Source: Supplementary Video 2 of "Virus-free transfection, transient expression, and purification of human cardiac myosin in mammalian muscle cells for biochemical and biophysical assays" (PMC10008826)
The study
The authors express the motor domain of human β-cardiac myosin (S1L, tagged with eGFP and FLAG) in mouse C2C12 muscle cells using a chemical transfection reagent instead of a virus, purify it together with the mouse light chains, and test it in functional assays.

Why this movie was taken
It is a representative in vitro motility assay of the second protein preparation (Prep 2), which went through two rounds of "deadheading" (affinity purification intended to remove inactive myosin heads). There are no cells in view. The myosin is held on a nitrocellulose-coated coverslip by anti-GFP antibodies and is not itself visible; the bright objects are rabbit actin filaments labelled with rhodamine-phalloidin. The solution contains 2 mM MgATP and methylcellulose, at about 25 °C. Single panel, epifluorescence, 63X objective, 5 frames per second; printed clock 0.0 to 19.8 s. Scale bar 10 µm.

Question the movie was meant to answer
How do actin filaments behave on a surface coated with this purified myosin in the presence of ATP, and do all filaments behave alike?

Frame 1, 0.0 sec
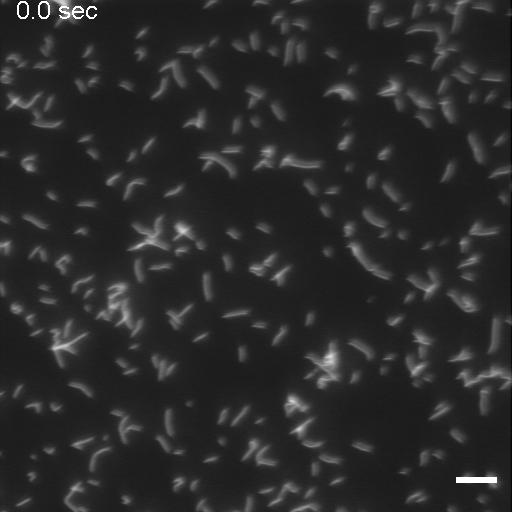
Actin filaments lie on a bed of surface-anchored human β-cardiac myosin motor domains, which are unlabelled here. Each S1L, carrying mouse light chains, is held through its GFP tag so that its head can reach actin. From other work, ATP binding releases the head from actin, hydrolysis re-primes the lever arm, and rebinding with phosphate release drives the stroke. ADP release then frees the site for the next ATP. Because heads step toward the barbed end and are fixed here, a filament should glide with its pointed end leading. Methylcellulose limits sideways diffusion, keeping filaments near the motors between brief attachments. A damaged head that binds actin but does not let go in ATP would act as a tether, which is why deadheading matters and why filament-to-filament differences are informative.

At 0.0 s, hundreds of phalloidin-stabilised filaments are held close enough to the surface to be imaged along their length. Most are only a few micrometres long, with some around 10 µm; several are bent, and others cross or gather in star-like clusters. The broad, doubled outlines probably reflect blur rather than bundling. One frame cannot show which filaments are gliding, tethered or merely lying there; bends alone do not prove motor force.

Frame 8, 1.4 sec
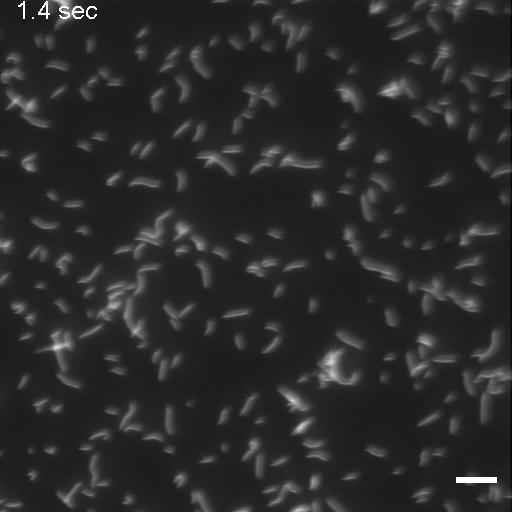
The cardiac myosin heads are active: many filaments glide mostly along their own length and keep advancing from frame to frame. Clear examples cover roughly 3 µm in 1.4 s, about 2 µm/s. Neighbours travel in different directions, as expected when each filament's polarity sets its course on randomly anchored heads; flow would carry them together. Some paths curve: a long filament near the right edge turns its leading end sideways, probably because its free tip fluctuates before new heads catch it and the rest follows.

Not all filaments behave alike, and stillness is common: roughly a third of the filaments that can be followed move slower than 0.3 µm/s, although gliding neighbours share the same ATP. Two clear cases are a straight filament just below centre and a long one well above it, right of centre. Local binding by heads that fail to release is plausible, but too few working heads or filament entanglement could also stall them. One dense cluster changes as a curved filament arcs out from its edge, so clusters are not uniformly immobile. Such a short interval cannot separate a pause from permanent arrest.

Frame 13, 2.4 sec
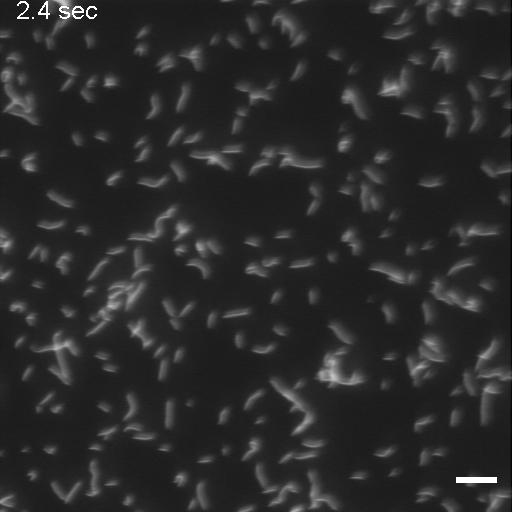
The cardiac myosin heads keep propelling actin, and no filament I can follow clearly reverses. One moves about 2.5 µm to the left in this second, within the earlier speed range. At the right edge, the long filament that had bent now straightens as its body follows its turned leading end, supporting the idea that the front sets the path.

Below the dense cluster that lies below and right of centre, two apparently overlapping filaments slide apart along the same line, one end toward the upper left and the other toward the lower right. Their bright overlap fades as they lengthen into a longer V with a neighbour. Opposite polarity explains this well; an actin filament growing or annealing would not be needed.

The straight filament below centre and the long one above remain in place, now for 2.4 s. That favours tethering over a very brief pause, but does not exclude entanglement. Just beneath the straight one, a short upright filament that had been climbing at about 2 µm/s stops at about 1.6 s, so a gliding filament can also become arrested. To the right, a mobile filament glides into a crowded group, so some clusters probably form by encounters.

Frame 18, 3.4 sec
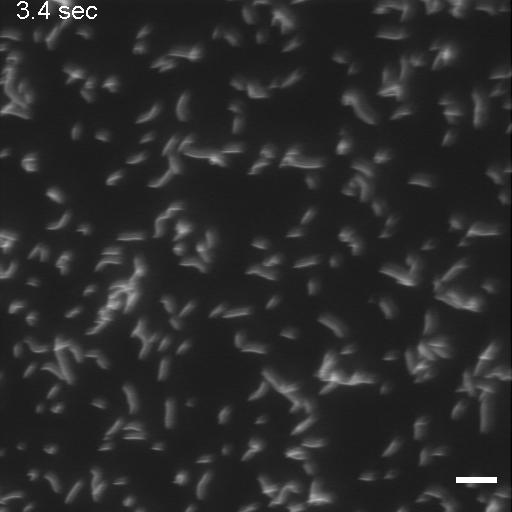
The myosin heads keep driving actin along its own axis, and crowded groups now look like transient crossings. From the dense cluster below and right of centre, one filament extends rightward, and others emerge above and below it. Isolated gliders still advance about 2.5 µm in this second, so average speed is steady, with no sign that the heads are running short of ATP.

The long V below centre comes apart: its lower arm separates while the upper filament continues up and left. This strengthens the overlap explanation, although a break cannot be ruled out. Another glider runs up to that filament's side.

The straight filament below centre and the long one above still hold position at 3.4 s, as do a vertical filament in the lower left and several isolated short ones. Entanglement therefore cannot explain every stall. Non-releasing heads are a good candidate, but patches with too few active heads remain possible. A short glider reaches the straight filament's left end without visibly dislodging it.

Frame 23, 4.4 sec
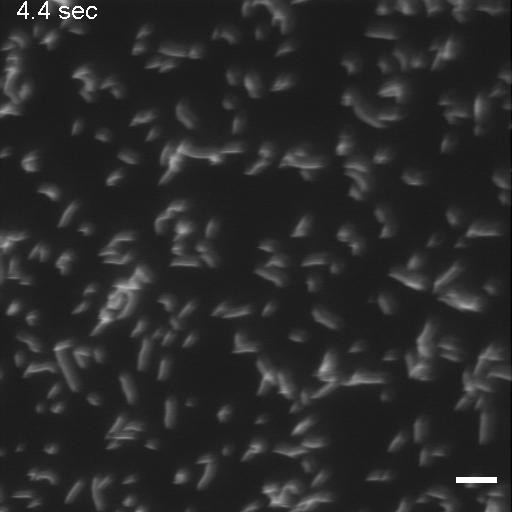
The myosin heads keep the population gliding at about 2 µm/s, with the fastest isolated filaments near 2.5 µm/s, in unrelated directions. At the upper right, a long filament follows a curved path, its front now turned to the right and meeting a shorter filament. At the left, a curved one straightens as it travels up and right.

Crossings continue to resolve. A Y-shaped group at the lower left separates as one filament glides downward, while right of centre two short filaments converge into one overlapping outline.

The straight filament below centre and the long one above still hold at 4.4 s. The short glider that reached the straight filament's left end has hardly advanced since, while another short filament glides up against the underside of the long one without moving it. The first glider's arrest fits a shared patch of non-releasing heads, but blockage by its neighbour is equally possible. Stalling therefore remains local, against ATP depletion as its cause.

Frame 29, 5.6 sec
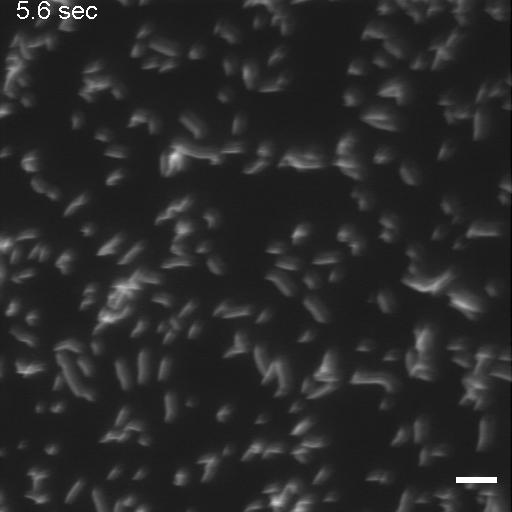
The myosin heads keep gliding actin at about 2 µm/s, the fastest near 2.5 µm/s. Short filaments right of centre advance about 3 µm in this 1.2 s, with neighbours moving down and right or up and left, so ATP-driven cycling shows no sign of slowing.

Front-led steering appears again. Below and right of centre, a filament slides right from its crowded neighbours as its leading end bends downward; at the upper right, the long filament draws its curved trailing part forward and straightens. Farther right, two filaments converge end to end into one smooth arc. They may only overlap, since annealing cannot be distinguished here. A left-hand crossing separates into two parallel filaments, another transient encounter.

The straight filament below centre and the long one above still hold at 5.6 s, while the short one at the straight filament's left end only creeps. The short filament that came up from below crosses the long one toward its left end without displacing it. Its continued passage argues against a completely motor-poor patch there and modestly favours filament-specific tethering.

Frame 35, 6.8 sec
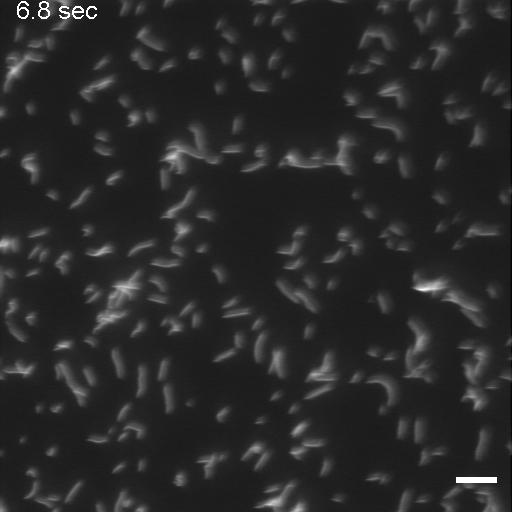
The myosin heads keep gliding actin at about 2 µm/s. In a row of near-parallel filaments at the lower left, one slides up while its close neighbour slides down, so direction is set by each filament's polarity. A third in the row stays put. Right of centre, two filaments approach head-on and now meet end to end. Because both lead with their pointed ends, this is almost certainly contact or overlap, not annealing, which needs opposite ends. Below and right of centre, the filament with the bent tip now forms a hook as its body follows.

The short filament at the straight one's left end has slid free, up and to the right, at about 2 µm/s; it paused, perhaps blocked, rather than being permanently held. The straight filament and the long one above still hold. The short filament that crossed the long one now lies over its left end, another slides rightward along its upper side, and a third, arriving from the right, touches its right end. None displaces it, strengthening the case for filament-specific tethering.

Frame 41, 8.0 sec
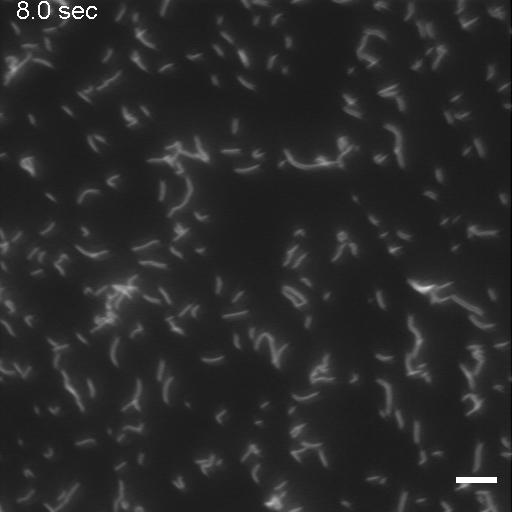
The myosin heads keep gliding actin at about 2 µm/s or slightly more: a short filament just below centre moves left by about 3 µm in this 1.2 s. Sharper focus reduces the doubled outlines to single lines, supporting blur rather than bundling.

The head-on pair right of centre now lies side by side in a narrow, closed outline. Each filament evidently slid past the other, confirming contact rather than annealing and showing that motors can drive closely apposed filaments in opposite directions.

Below centre, a nearly upright filament bends into a tight arch as its leading part apparently turns over and runs down into a neighbour. A curve only a couple of micrometres in radius is sharp for phalloidin-actin, so heads probably push the body while its front is deflected or held.

The straight filament still holds at 8.0 s. The long one above, held for about 7 s, appears to start creeping rightward along its own axis, while the filament arriving from the right overlaps its right end. Its left end seems to curve upward, but that is probably the short filament lying across it. What freed it is unseen: active heads may have pulled it loose, or a holding head let go.

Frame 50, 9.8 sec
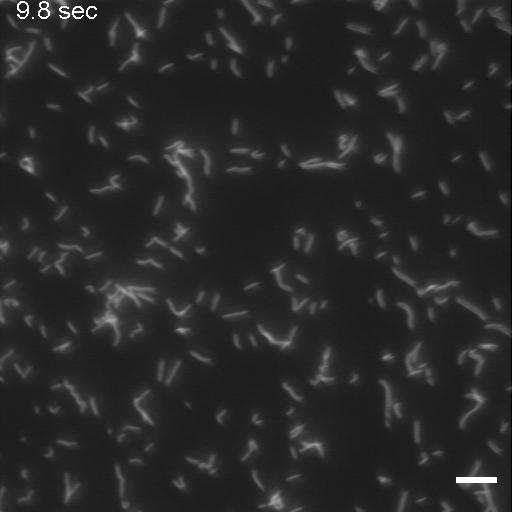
The myosin heads keep gliding actin at about 2–2.5 µm/s. Beside the straight filament below centre, two short filaments each cover roughly 4 µm in this 1.8 s, one up and right, the other down. Active heads therefore work within a few micrometres of a filament that still has not moved, so ATP loss or a broad motor-poor area cannot explain its arrest; a local tether fits best. Several short filaments also hold position, including the upright one just beneath it, still since about 1.6 s.

The closed outline right of centre opens as its head-on pair separates, one filament heading up and left, the other down and right, confirming independent opposite polarity. The tight arch below centre also unfolds as its left limb feeds through the bend, so that deflection was temporary.

The long filament above centre is now clearly under way: it slides right by about 2 µm, while the filament that came in from the right slides left along it, so the pair shows as two near-parallel lines. The short filament that had crossed it stays behind at its old left end. Arrest on this surface is therefore reversible for at least one filament.

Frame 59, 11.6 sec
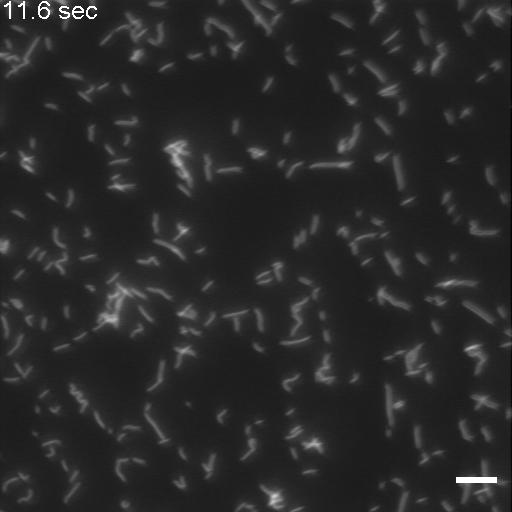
The myosin heads keep working at about 2 µm/s, and a stalled filament restarts: the short upright one below the straight filament, still since about 1.6 s, moves off at 9.8 s in its original direction. It climbs nearly 4 µm in 1.8 s and meets the straight one at a right angle, leaving it in place. A tether that lets go would explain such stop-and-go travel. From other work, a trace of myosin that stays bound too long makes filaments move intermittently [PMC5524339]. The straight filament's own tether outlasts 11.6 s.

The V below centre separates into at least three filaments: the left limb moves up, another slides right along the base, and the right limb rises into a small group. That last one ends in a zigzag, probably because its front is held while heads push the rear, though overlap could mimic this.

Crowding works both ways. Two filaments leave the right side of the dense left-hand cluster, whereas the tail of the cluster above centre is drawn upward about 3 µm, more likely gliding than actin loss given phalloidin.

The freed long filament above centre slides another 2 µm or so to the right as its overlapping neighbour pulls away leftward.

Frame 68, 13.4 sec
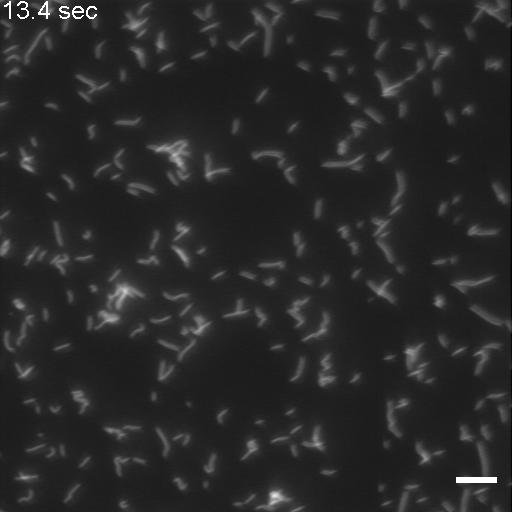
The cardiac myosin heads keep cycling at about 2 µm/s, and they can work right beside an arrested filament. The short filament that met the straight, stalled one from below crosses it and emerges above, covering about 4 µm in 1.8 s without clear slowing. The stalled filament therefore neither blocks traffic nor marks a dead patch. A few non-releasing heads bound to that particular filament still fit best, though they remain unseen.

The long filament above centre, once arrested, is now free of its overlapping neighbour and slides right by about 3 µm, speeding up toward the normal 2 µm/s as its front turns up and right. Its slower travel while the opposing filament lay along it hints at drag or shared heads, but this is one case.

The zigzag filament becomes more compact as its lower end moves up, favouring a held front with heads pushing the rear. The dense left-hand cluster opens into two groups, and a knot above centre draws out into an arc, either one filament unfolding or overlapped filaments sliding apart.

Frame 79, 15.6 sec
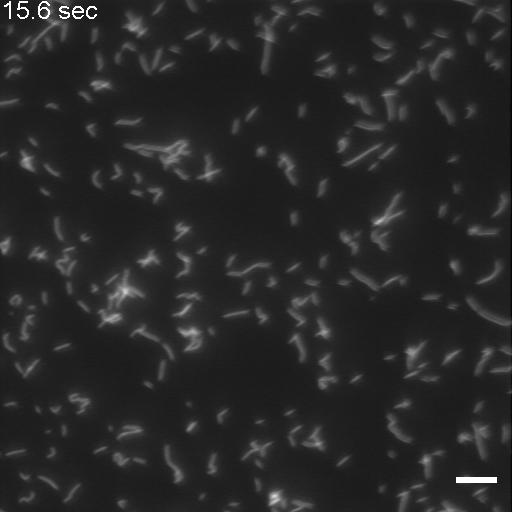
The myosin heads still drive actin at roughly 2 µm/s. One filament emerges about 5–6 µm leftward from the cluster above and left of centre, while below and left of centre another glides up into a group, making it denser. The short filament that crossed the straight, stalled one continues upward by over 4 µm. The straight one still holds at 15.6 s, as do a folded filament beside it and several isolated ones, so two behaviours coexist in the same ATP.

The long filament that had been held for about 7 s, farther up and right of centre, now glides up and right at about 2 µm/s, its body following its turned front. Full-speed travel after a long arrest supports a reversible tether over permanent damage to that filament.

Near the centre, just above the straight filament, a different filament moves left by about 4 µm and catches up with a shorter one, forming a smooth S. Same-direction travel permits annealing, but overlap explains it equally well. Left of centre, a straight filament advances downward while its front turns left, another front-led bend.

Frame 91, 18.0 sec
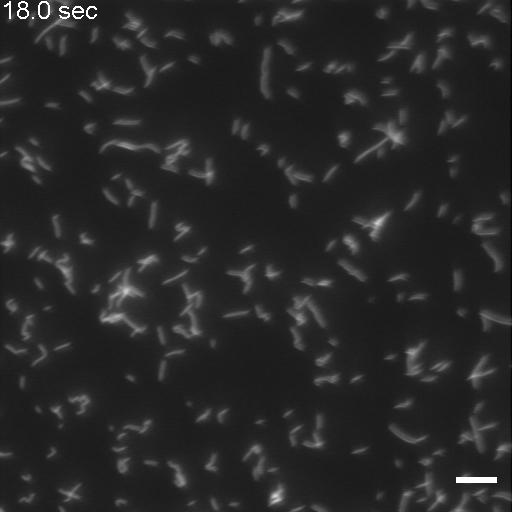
The myosin heads keep gliding actin at about 2–2.5 µm/s: the long upright filament above centre slides down out of its cluster by nearly 6 µm in 2.4 s, and another draws out leftward from the group at upper left by a similar distance, its front now bending downward.

Clusters form as well as disperse. Right of centre, one filament comes down, one glides rightward and a straight one, the long filament that had been held early on, climbs up and right, so their paths converge into a star. Below it, one arm of a V slides away while the other filaments gather more tightly. This suggests independent motors steering each filament by polarity, without need of any attraction between filaments.

The S near the centre shortens as its right end moves left while its left end holds, favouring overlap over annealing, though a held front with a buckling body is possible. The short filament that had crossed the straight one has stopped against its underside and forms the stem of the resulting Y.

The straight filament still holds at 18.0 s, as does the core of the dense left-hand cluster, even as a glider joins its lower edge. Persistent local tethering remains the best explanation for the straight filament; entanglement could contribute in the cluster.

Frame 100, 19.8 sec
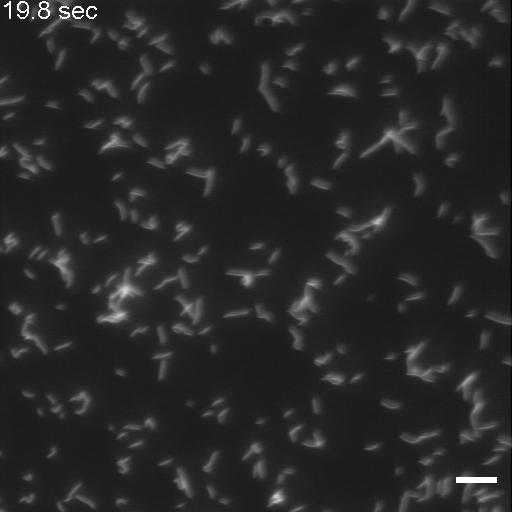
The myosin heads still drive gliding at about 2 µm/s at the end of the record: the long upright filament above centre advances about 4 µm in 1.8 s as its front bends down and right. At the lower right, a curved filament moves about 3 µm rightward.

Right of centre, two apparently overlapping short filaments lengthen into one line and then part, which explains their temporary length without growth. The star above them opens into distinct arms. The long wavy filament at upper left crumples toward its nearly fixed left end, probably because its front is caught while heads push the rear; separating overlaps remain possible.

Running filaments have slowed only slightly since the start, but more are now still: about 40% of one-second tracks move slower than 0.3 µm/s, against about 30% early on. Trapping in growing contacts or accumulating tethers could do this; focus changed too, so the rise is tentative.

The straight filament below centre has now held for the whole 19.8 s. Sustained gliding beside persistent arrest rules out general ATP depletion and best fits active heads mixed with a minority of non-releasing ones surviving two deadheading rounds. Because the heads are unlabelled, that cause remains an inference, and filament-specific defects or other surface attachments could contribute.

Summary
Surface-held human β-cardiac myosin heads, unlabelled here, repeatedly bind actin, stroke and release. From other work, ATP drives this cycle and filament polarity sets direction. From 0.0 to 19.8 s, filaments that were running glided lengthwise at a median of about 1.85 µm/s (middle half 1.4–2.2), slowing only slightly, from about 1.9 to 1.7 µm/s. Run directions were spread evenly, so flow did not carry them. Fronts set the path: at 5.6–8.0 s one filament's tip bent and its body followed.

Two filaments met head-on at 6.8 s, lay side by side at 8.0 s and had parted by 9.8 s. Crossings formed and resolved throughout, although the dense left-hand cluster kept a core. A straight filament below centre never left its place, even when a short glider crossed it by 13.4 s. It was not alone: of the outlines present at 8.0 s, about a fifth kept their position to the end. Other arrests ended. A long filament above and right of centre held for about 7 s, then slid away; a short upright one below centre stopped at about 1.6 s and resumed at 9.8 s. Crumpling at 11.6 and 19.8 s probably reflects held fronts pushed from behind, though overlap could mimic it.

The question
The filaments clearly do not all behave alike. In one-second tracks, roughly 35% moved slower than 0.3 µm/s and somewhat more than half moved faster than 0.5 µm/s. Some never moved, some ran throughout, and some stopped and restarted. The straight filament below centre is the strongest permanent case: compare 0.0, 3.4, 8.0, 13.4 and 19.8 s, with active gliding beside it at 9.8–13.4 s. That rules out general ATP depletion. Non-releasing heads surviving two deadheading rounds fit best; in skeletal myosin assays, removing such heads raises the motile fraction [PMC6494787]. The heads are invisible here, so other surface attachments or filament defects remain possible. In the companion movie of Prep 1 (one deadheading round), the same measurement gives about 54% slower than 0.3 µm/s and a running median near 1.6 µm/s. That agrees with a benefit from the second round, but it is one field each, and the Prep 1 filaments are fewer and longer.

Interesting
1. Arrest can be reversible. The short upright filament waited about 8 s and then left in its original direction at about 2.2 µm/s; the long one crept at first and reached about 2 µm/s after an opposing neighbour had slid off it. Weakly held tethers that let go, or are torn off, could explain both, and a trace of long-bound myosin makes filaments move intermittently in other assays [PMC5524339]. I am confident of the stop and restart, less of the cause. Following dwell times against filament length and ATP, with single-molecule imaging of the heads' eGFP, would test it.

2. Closely apposed filaments slid past each other in opposite directions (6.8–9.8 s). Heads can probably serve both at once, without strong actin–actin adhesion. I am fairly sure of the passing, less of the mechanism. Two-colour, polarity-marked filaments at varied head densities would test it.

3. The share of slow or still tracks rises from about 30% to 40% while runners hardly slow, and some crowded sites persist, including the left-hand core and a bright knot near the lower edge at 8.0–19.8 s. Arrested filaments may trap gliders, tethers may accumulate, or methylcellulose may promote bundling by depletion. Confidence is low, since focus also changed. Mapping arrivals and dwell times while varying methylcellulose, or adding extra deadheading or unlabelled blocking actin, could separate these.

